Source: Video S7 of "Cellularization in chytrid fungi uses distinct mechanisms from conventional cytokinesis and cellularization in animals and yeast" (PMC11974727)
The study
The authors use live imaging, inhibitors and laser ablation to study how the multinucleated mother cell (sporangium) of the chytrid fungus Spizellomyces punctatus is divided into many daughter cells.

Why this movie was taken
It is a laser-ablation test on actin-based furrows at a very early stage of cellularization. The strain expresses Lifeact-mClover3, a probe for F-actin; it is the only marker, shown in a false-colour scale (dark purple low, yellow high, as it appears in the frames). Single panel, one spinning-disk confocal plane through the middle of the cell, one frame per second. The printed clock, read as min:s, runs from -00:23 to 01:38; zero is presumably the ablation, but this is not stated. The laser pulses last about 2 s, and camera frames taken during them are blank. The cut site is not marked in the two frames seen. Scale bar 5 µm.

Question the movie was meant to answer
How, if at all, do the actin structures change in position, shape or brightness after the laser cut?

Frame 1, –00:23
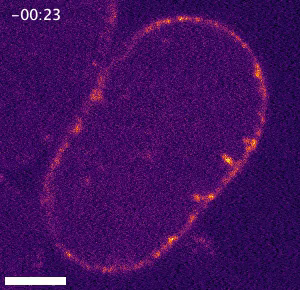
This is the sporangium of a chytrid, a mother cell whose nuclei multiply in shared cytoplasm. In other work on this fungus, the plasma membrane then folds inward with F-actin, and the furrows join into a network of polyhedral compartments, packaging nuclei into daughter cells that become swimming zoospores. Actin could help by pulling as a contractile, myosin-driven network, by pushing or supporting membrane through polymerization, or by guiding new membrane. The cut probes the first possibility: actin held under tension should spring away from the break within seconds, whereas slack actin should stay put or simply lose signal where it was hit.

The cell, about 22 µm long, is only beginning to divide its cytoplasm. Lifeact reports a thin, uneven cortical layer of F-actin around its edge, with brighter patches, some of which may be endocytic actin patches or furrow start sites. Along one flank, a few actin-rich projections reach roughly 1–2 µm inward, probably young furrows seen in cross-section, while the interior has no connected actin network. Any tension would therefore be carried by the cortex or by these short structures, not by a cell-wide lattice. Membrane and nuclei are unlabelled, and one frame cannot show whether the projections are growing.

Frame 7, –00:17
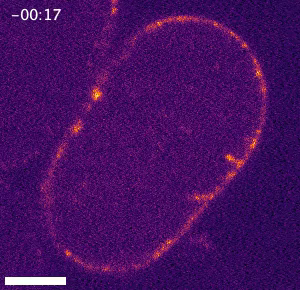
Before the cut, the sporangium's actin is already turning over within seconds while its two clearest young furrows stay rooted in the same stretches of cortex. The middle one shortens slightly: its inner end drops from about 1.8 to 1.5 µm inward, mostly within a second or two around –00:18, while the lower one holds at about 1.25 µm. The middle furrow's Lifeact signal also redistributes: its bright inner part dims as its base becomes more continuous with the cortex, probably through local filament assembly and loss, though slight tilting through the focal plane could contribute.

The uppermost short spur fades almost completely into the cortex, so it may have been a transient actin patch rather than a furrow, as I first grouped it. On the opposite flank, a cortical patch brightens over several seconds and stays put. In fission yeast, endocytic actin patches last roughly 20 s (PMC6977972), so this could be one, but no endocytic marker confirms it.

This sets the baseline: neither dimming nor a shift of about 0.2 µm in a second can by itself demonstrate a laser effect, whereas a larger abrupt displacement would stand out.

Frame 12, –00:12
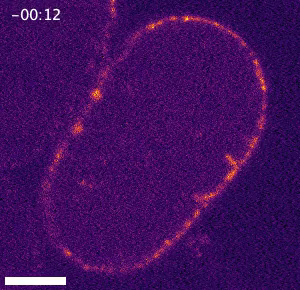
The young furrows remain flexible, remodelling structures, still before the presumed cut. The furrow farther up the flank swings by a fraction of a micrometre: its inner tip stays almost still while its base shifts about 0.4 µm along the cortex, leaving it more steeply angled. Its bright tip fades as Lifeact evens out along its length and the cortex beside its base brightens. Filaments probably assemble there while others disassemble at the tip, although a curved furrow drifting through the confocal plane could look similar. Its neighbour stays attached but loses its bright inner end and blends into the cortex at a shallow angle, its inner edge drawing back by no more than about 0.15 µm.

Swinging of the base along the cortex thus occurs without the laser, but the tip of the upper furrow keeps its depth, about 1.5 µm. The two bright patches on the opposite flank persist in place, so they are not very brief actin bursts, though this does not settle whether they are endocytic. No interior actin network has formed.

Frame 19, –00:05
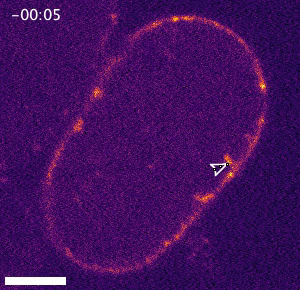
The sporangium's young furrows keep remodelling without advancing. The furrow farther up the flank still reaches about 1.5 µm inward, and its tip regains Lifeact signal while the bright stretch of cortex beside its base shrinks to a small spot. Its neighbour has recovered a bright, compact F-actin core and again stands off the cortex. That earlier loss of signal was therefore reversible, consistent with rapid filament turnover, though focal drift remains possible. The two opposite-flank patches also persist, so they outlast the briefest endocytic bursts.

The arrowhead now pointing at the upper furrow, about midway between tip and cortex, probably marks the intended cut; no damage is visible yet. In this plane the furrow is anchored only at the cortex, with no actin visible beyond its tip. If it carries load, cutting it might make it shift abruptly, either by parting from its base or by dropping back toward the cortex. Tension along a furrow rim running out of plane would be seen here only through its effect on this cross-section.

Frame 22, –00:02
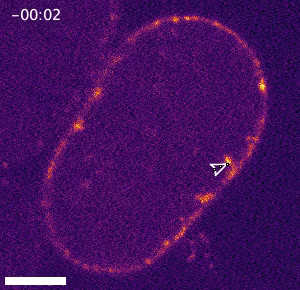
The sporangium's two young furrows hold position over these last seconds before the presumed cut, while the actin within them shifts slightly. The upper furrow, at the arrowhead, keeps its length and angle. Its Lifeact signal strengthens at the inner tip, and the compact cortical spot beside its base spreads into a broader band. Local filament turnover could do this without moving the membrane, although changes this small are close to frame-to-frame noise. The neighbouring furrow stays attached and bright, and the cell outline is unchanged, with no sign of damage yet.

Farther up the same flank, a faint actin spur again projects inward from the cortex. If it is the one that faded earlier, my reading of it as a transient patch was too firm: it may be a furrow start site where actin comes and goes.

The upper furrow thus enters the test well labelled and nearly still, so a sudden jump within a second or two would exceed its recent motion.

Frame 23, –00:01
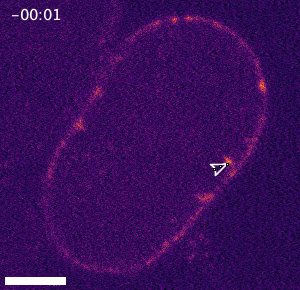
The sporangium's actin keeps its arrangement over this second, and nothing recoils. Lifeact signal falls together in both young furrows, the opposite-flank patches and the distant cortex. Filaments are unlikely to disassemble cell-wide within a second, and the surroundings darken too, so this is more probably a shortened exposure as the laser sequence starts than actin loss.

Both furrows stay attached at the same places and angles, and the upper one still reaches about 1.5 µm inward. Its inner tip remains its brightest part, while the link to its base looks thinner, but at this signal level that is not evidence of a break. The arrowhead's point lies just below that bright tip, about mid-furrow; a cut there would probe tension between tip and cortex. Brightness in this frame should not serve as the pre-cut baseline, but positions can.

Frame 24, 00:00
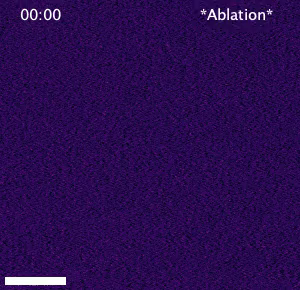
The sporangium is now being cut: the printed label confirms that clock zero is the ablation, which I had only presumed. Its actin response is hidden, because the camera records no Lifeact signal during the pulses. Cortex, furrows and background vanish together, so this blank says nothing about actin loss.

The unseen interval matters because a tensed actin structure would begin to spring apart at once. In animal epithelia, severed actomyosin moves fastest in the first second or so, then slows over several to tens of seconds as viscous drag absorbs the motion. About 2 s of blindness could therefore hide the initial recoil speed here, but probably not a lasting displacement.

When signal returns, the test is whether the upper furrow has parted in the middle or dropped back toward the cortex. Its depth stayed near 1.5–1.6 µm for the 16 s before the cut, so an abrupt loss of more than about 0.2 µm, absent from its neighbour, would count. Dimming in place could mean bleaching or filament destruction without tension.

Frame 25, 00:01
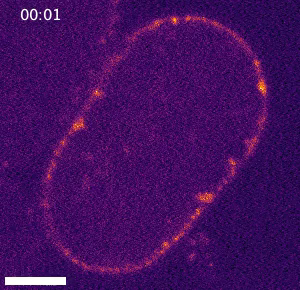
The sporangium's targeted furrow comes out of the pulses shortened and dim, the clearest change so far. Its inner edge now lies about 0.9 µm from the cortex instead of 1.5 µm, and its brightest inner end sits roughly 0.4 µm nearer the cell edge. In the 16 s before the cut its depth had stayed within about 0.1 µm. About two thirds of its Lifeact signal is gone, and the cortex just above its base dims by about half. The neighbouring furrow, only a few micrometres away, keeps its depth, place and brightness, and the faint spur farther up the flank is still there, so a cell-wide focus change or bleaching cannot explain this.

The cut therefore probably took effect. The furrow has dropped toward the cortex as a whole rather than gaping. That fits release of something that held its tip inward, perhaps tension along a rim running out of plane. It also fits a fold that lost its stiffening actin and was flattened by membrane tension. Bleaching or destruction of the tip could account for part of the shortening. The cell outline stays smooth, with no sign of rupture, and cortical Lifeact elsewhere has returned.

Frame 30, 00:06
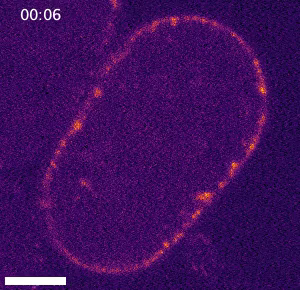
The sporangium's targeted furrow goes on collapsing toward the cortex, but ever more slowly. Its inner edge falls from about 0.9 to 0.6 µm inward, mostly within the first two to three seconds, and by 00:05–00:06 it lies almost flat along the cell edge. Together with the drop hidden by the pulses, it has lost about 0.9 µm of depth. A fast start that decays over a second or two is how a loaded structure relaxes against viscous drag. The bright inner end itself travels outward, which bleaching alone would not produce. The neighbour holds at about 1.1 µm, so the response is local. This supports mechanical release, but does not say whether myosin tension or actin stiffness had held the fold up.

Lifeact brightens at the furrow's inner end until about 00:04, then eases, while the whole structure regains a little over half its signal, consistent with local filament assembly or compaction. The dimmed cortex above the base partly refills. A cortical patch grows between the two furrows, and the spur higher up fades back toward the cortex. A faint spot sharpens in the cytoplasm near the opposite flank, perhaps an actin structure entering the focal plane.

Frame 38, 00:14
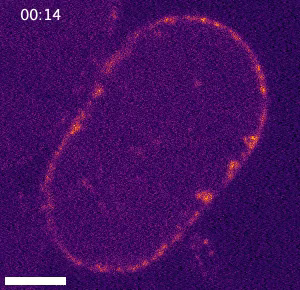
The sporangium's targeted furrow bottoms out and begins a slow recovery. It stays flattened at about 0.6 µm until around 00:09, then its inner edge creeps back to roughly 0.7 µm as Lifeact fills in more evenly from tip to base. The fast relaxation is therefore over, and what follows is too slow to be recoil; filaments are probably reassembling on what remains of the fold. Its neighbour holds its depth and gathers into a compact wedge.

About 2 µm farther up, the recurring spur grows from around 00:09 into an actin-rich wedge reaching roughly 1 µm inward, and it persists. My reading of it as fading was premature: it behaves like a furrow start site, probably assembling filaments locally, although a furrow entering the focal plane could look similar.

The cortical patch between the two furrows disappears by 00:14, leaving faint cortex there. Actin may be concentrating in the furrows, but independent patch turnover fits equally well. The cytoplasmic spot fades too.

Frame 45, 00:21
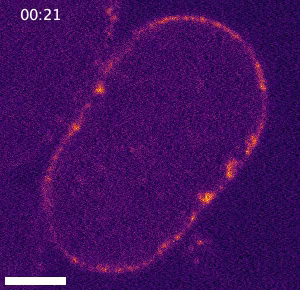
The sporangium slowly rebuilds the flattened furrow while it keeps redistributing actin along the flank. The targeted furrow's inner edge advances from about 0.7 to 0.9 µm, and its Lifeact signal climbs toward three quarters of its pre-cut level, brightest at the lower end of the structure around 00:17–00:19. The cortex between it and the wedge farther up thins. Actin thinning here some 15 s after the cut is more likely ordinary turnover than a delayed break, since neither side springs away.

The wedge farther up flattens in steps from about 00:17: its inward corner fades and its Lifeact spreads along the cortex into a short band. I was too quick to call it persistent; either the furrow start site is again losing inner filaments, or a tilted fold is leaving the focal plane. The lower neighbour gathers Lifeact near its base while its thin inner tip shortens slightly, by about 0.1 µm.

On the uncut flank, one cortical patch brightens and the other shrinks, so remodelling of this kind needs no laser damage.

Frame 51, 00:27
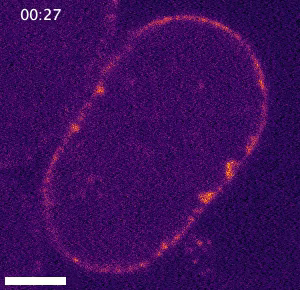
The sporangium keeps rebuilding the targeted furrow nearly half a minute after the pulses. Its inner edge advances from about 0.9 to 1.0 µm, a small step that continues the steady regrowth, while its neighbour stays near 0.95 µm. From about 00:24 its Lifeact sharpens into a small hook, bending from the cortex and running beside it to the inner tip. Filaments may be gathering along a fold that survived the cut or is forming again, though a slight focus change could also sharpen it. The furrow is still joined to the cortex by faint actin, so nothing indicates late separation.

The lower neighbour's bright core spreads into a more even wedge without moving, while the band farther up slowly dims, continuing its loss of actin.

The two patches on the uncut flank have now lasted over 40 s, longer than typical yeast endocytic patches. That weakens my endocytic reading and favours stable cortical assemblies, perhaps furrow start sites, unless endocytosis repeats at the same spots.

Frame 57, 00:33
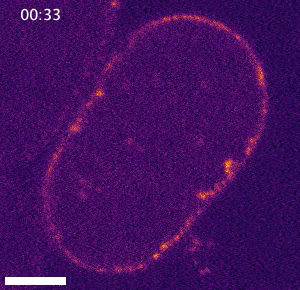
The sporangium fills in actin between its two young furrows while the targeted one keeps lengthening. From about 00:30, Lifeact builds along this stretch of cortex until a continuous arc runs from the targeted furrow to its neighbour. Filaments probably assemble locally or spread from the furrow bases, though a slight focus change could also reveal more cortex. The earlier thinning here was therefore reversible, like ordinary turnover rather than a lasting break.

The targeted furrow's hook condenses into a compact bright inner end, still linked to the cortex, and its inner edge moves from about 1.0 to 1.2 µm inward. Its Lifeact signal is close to the pre-cut level, so filaments have returned before full depth has. Its neighbour loses the broad part of its wedge and becomes a slim, bent spur with little change in depth.

On the uncut flank, one patch shrinks and slides about 0.3 µm along the cortex. Such sideways sliding occurs without a cut, but only the targeted furrow shows a steady inward advance.

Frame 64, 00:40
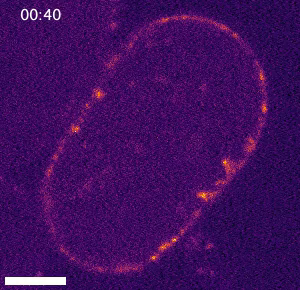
The sporangium rebuilds its targeted furrow nearly to its former reach, 40 s after the pulses. The inner edge advances from about 1.2 to 1.4 µm, still at roughly 0.02–0.03 µm per second. Its hook gains a second, firmer link to the cortex: around 00:37–00:38 actin outlines a small loop with a dim centre, which then fills, leaving a broad base and a slim inner point by 00:40. Lifeact may be lining both faces of a tiny membrane fold, with filaments assembling near its base, but a tilted fold drifting through focus could look alike. This gradual advance is regrowth, opposite in direction to the recoil and far slower.

The neighbour rebuilds a bright wedge from about 00:37, its tip advancing only about 0.1 µm, so its recent slimming was reversible. The arc between them breaks up again, suggesting actin turnover rather than a durable connecting cable.

Farther up, the fading band thickens again by 00:39, so its actin loss was not final. The two uncut-flank patches have now lasted over 50 s.

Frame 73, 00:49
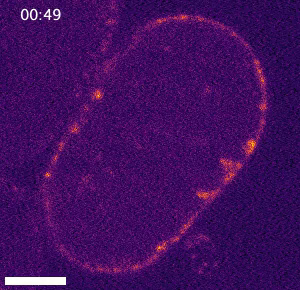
The sporangium completes the targeted furrow's recovery: its inner edge reaches about 1.6 µm, its depth just before the cut. As it lengthens, its slim inner point and broad base become a roughly triangular actin structure. Around 00:45 two limbs diverge toward the cortex about a faint, dimmer centre, which Lifeact partly fills by 00:49. This repeats the earlier loop and modestly supports actin lining a small membrane fold, though an obliquely cut or branching furrow could look the same. Regrowth within 50 s at almost the same site shows that the laser did not destroy the capacity to build a furrow there; local filament assembly is the likely means, whatever had carried the load.

The neighbour keeps a bright wedge until 00:47, then slims again with its tip in place. Farther up, the band condenses from about 00:45 into a bright, compact mass, so this start site has regained actin once more. Meanwhile a row of cortical spots well below the furrows dwindles to one, again pointing to local turnover. The uncut-flank patches have now lasted over a minute.

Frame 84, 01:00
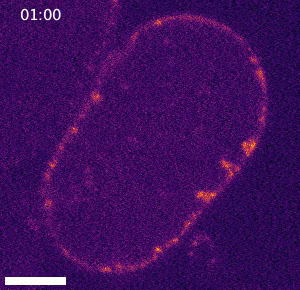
The sporangium's young furrows trade actin shapes again, each staying anchored, now that the targeted one is back near its pre-cut reach. The targeted furrow loses the broadening I described at 00:49, so that was temporary. From about 00:53 its lower limb along the cortex shortens, leaving by 01:00 a slim spur with two short feet on the cell edge. Its inner edge stays at 1.5–1.6 µm, so the steady regrowth has stopped. The neighbour does the opposite, filling from a slim spur into a bright wedge by 00:55, without deepening.

Farther up, the compact mass sharpens into a wedge as its inward corner extends about 0.2 µm, so this start site may be building a fold again. Two feet at the cortex would fit actin lining both faces of a small membrane fold, but without a membrane marker, branching or oblique sectioning remains possible.

Opposite changes in adjacent furrows are hard to blame on uniform focal drift alone and favour local filament turnover. The two uncut-flank patches have now lasted over 75 s.

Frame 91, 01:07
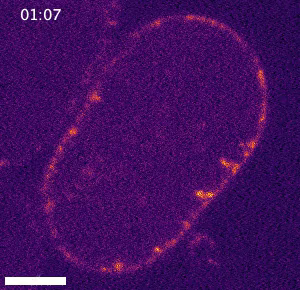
The sporangium's start site farther up the flank loses most of its inner actin again, while both established furrows keep or slightly extend their reach. Its compact wedge hollows around 01:02, then thins until two cortical spots and a faint inward wisp remain by 01:07. That weakens my suggestion that it was building a fold. The wisp still ends about where the wedge's inner corner was, so a fold could persist with less F-actin, or tilt out of focus.

The targeted furrow's link to the cortex thins around 01:02, then fills from 01:05 into one firm base, with its inner edge staying at about 1.5–1.6 µm. Thinning of Lifeact without a drop in depth contrasts with the collapse at the cut: ordinary filament loss of this size does not let the fold go, perhaps because the remaining actin or membrane still holds it. Its neighbour loses the lower part of its wedge by 01:03, and Lifeact gathers into two bright spots, at tip and base, as its inner edge advances about 0.15 µm. The two uncut-flank patches persist beyond 80 s.

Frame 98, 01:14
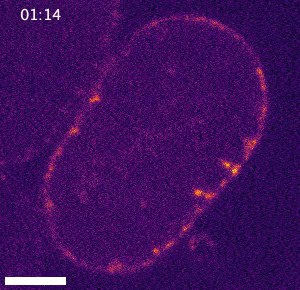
The sporangium refills its start site farther up the flank with actin, while the established furrows hold or slightly extend. The two cortical spots and inward wisp there merge from about 01:11 into a broad, diffuse wedge. Its inner corner ends slightly nearer the cortex than the wisp did, so actin returns without the furrow deepening. The site has now lost and regained actin several times in nearly the same place. This suggests that something lasting, perhaps a shallow membrane fold or a cortical nucleation site, outlives the filaments, though a tilted fold moving through focus could look similar.

The targeted furrow's Lifeact shifts toward its base, brightest there by 01:14, with its tip in place. Its neighbour brightens at the tip instead, and its inner edge moves inward from about 1.3 to 1.5 µm, a modest deepening of a furrow that was never cut. A small cortical spot appears between them from 01:11. The uncut-flank patches have now lasted about 90 s.

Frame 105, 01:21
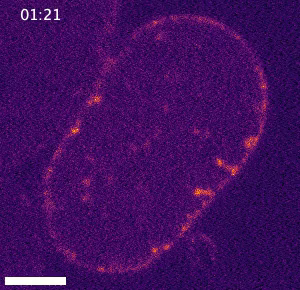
The sporangium's targeted furrow moves its actin back toward its inner end and reaches slightly deeper. Between about 01:16 and 01:20, the brightest Lifeact shifts by about 0.7 µm, from mid-furrow to the inner end, and the inner edge of the signal advances by 0.2–0.3 µm, to about 1.8 µm. Faint actin already reached part of the way, so filaments are filling an existing structure as well as extending it. Its base stays joined to the cortex. The neighbour straightens into a short rod with its bright tip in place, while the cortical spot between them fades.

The start site farther up condenses into a compact mass without deepening, and the uncut-flank patches have lasted over 95 s.

Faint Lifeact spots also appear in the cytoplasm from about 01:17, clearest as a pair near the uncut flank. They might be internal actin assemblies or furrows approaching from above or below. A small focus change could also reveal them, and they form no connected network here.

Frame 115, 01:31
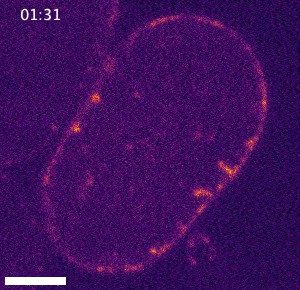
The sporangium redistributes F-actin along its targeted furrow, which stays anchored but draws back a little. The bright inner tip dims from about 01:23, and the inner edge retreats gradually from about 1.8 to 1.5 µm. Lifeact then fills the thin link to the cortex by 01:29–01:31, leaving one continuous bar. Filaments probably turn over along an existing fold, although focal drift could contribute. This retreat takes several seconds, unlike the sudden collapse at the cut, and shows how far a furrow can shorten without one.

The neighbour's straight rod bows slightly into an arc from about 01:26, its inner edge dipping by about 0.2 µm and returning by 01:31. The bow could mean slack, but an oblique section of a curved fold could look the same. The start site farther up flattens into a narrow cortical band, again losing its inner actin.

The cytoplasmic pair becomes a faint streak around 01:26–01:28, then fades, so it is not yet an advancing furrow in this plane. The uncut-flank patches have now lasted over 105 s.

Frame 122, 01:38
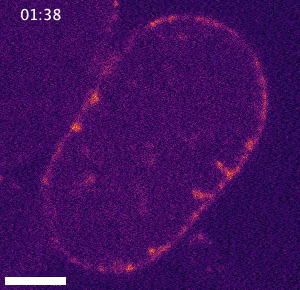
The sporangium ends the movie with both young furrows anchored and the targeted one fully recovered, 98 s after the pulses. The targeted furrow's even bar separates again into a bright inner tip and bright base: the tip sharpens by about 01:36, then the link between them thins by 01:38. Its inner edge stays near 1.5–1.6 µm, its depth just before the cut, so the link thins without gaping, as in earlier turnover cycles.

The neighbour loses its bow by about 01:35, gathering Lifeact at its tip, so my hint of slack in that curve was weak. The start site farther up thickens again, a cortical patch below the furrows spreads along the cell edge, and the uncut-flank patches have lasted about two minutes.

Overall, the cut was followed by a fast local collapse of the targeted furrow toward the cortex, then by regrowth over about 45 s. The furrow was therefore probably holding load, as tension in its actin or as stiffness against the membrane, and the cell can rebuild it quickly. One cell, one plane and 2 s unseen leave open which of these it was.

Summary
The sporangium is at the start of cellularization. In other work on this fungus, centrosomes move to the cortex, membrane invaginations start there, and actomyosin networks drive furrows inward to form polyhedral compartments (summarized in PMC13710129). Here Lifeact shows a thin F-actin cortex and two young furrows on one flank, with no connected network inside.

Before the cut, actin already brightens, fades and shifts within seconds. The targeted furrow shortens from about 1.8 to 1.5 µm by –00:17, then keeps that depth for 16 s. Across the blank at 00:00 it drops to about 0.9 µm, and by 00:05 to about 0.6 µm. Its neighbour stays at 1.0–1.2 µm. From about 00:09 the targeted furrow regrows steadily, at about 0.024 µm per second, back to about 1.6 µm by 00:49. It then varies between about 1.45 and 1.8 µm. The neighbour deepens modestly after 01:00, to 1.4–1.5 µm, and a third site loses and regains actin repeatedly.

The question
After the laser cut, the targeted structure changes in position, shape and brightness. It loses about 0.6 µm of depth within the 2 s hidden by the pulses and 0.3 µm more in the next 4 s, slowing as it goes (–00:02, 00:01, 00:06). Its bright inner end moves outward and the spur flattens against the cortex. At 00:01 it has lost about two thirds of its Lifeact, and the cortex just above it about half. The neighbour, 4 µm away, changes neither depth nor brightness, so focus shift or whole-cell bleaching is an unlikely cause. No gap opens and the cell does not rupture. Lifeact returns to near its pre-cut level by about 00:33 and depth by 00:49, through a hook (00:27) and a triangle (00:49). The dim frame at –00:01 and the blank at 00:00 are not actin loss.

This supports a furrow that held load and recoiled when cut. The load could be tension, perhaps along a rim out of plane, or actin stiffness holding a fold against membrane tension. Myosin is not labelled. Destruction or bleaching of the tip may explain part of the first drop, but not the continued outward movement. One cell without a mock-ablated control cannot settle it.

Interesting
1. Collapse takes seconds but regrowth about 40 s, at almost the same site and at a nearly constant rate. A surviving fold or nucleator may guide rebuilding. Confidence is high for collapse and regrowth, low for cause. Test: repeat the cut with membrane and myosin markers, with myosin or actin assembly inhibited, and with the laser aimed beside a furrow.

2. Site spacing becomes more even: the third site and the targeted tip move from about 2.2 to 2.9 µm apart, and the targeted and neighbour tips from about 4.0 to 3.1 µm. Centrosomes could set spacing, since the study's captions say that they reach the membrane before furrow initials form and remain tethered to furrows. Confidence is low, with few gaps and a cut in between. Test: track furrow bases with a centrosome marker in many uncut sporangia.

3. Actin sites outlast their actin: the third site fades and refills (00:14, 00:21, 01:00, 01:07), and the uncut-flank patches last about two minutes. Confidence is moderate for persistence, low for cause. Test: briefly depolymerize actin and see whether the same sites return.

4. The targeted furrow sometimes forms a loop or two feet (00:37, 00:45, 01:00). Actin may line both faces of a fold or surround a vesicular furrow initial, the form of early furrows named in the study's captions. Confidence is low, because branching or oblique sectioning fits too. Test: super-resolution imaging with a membrane dye.

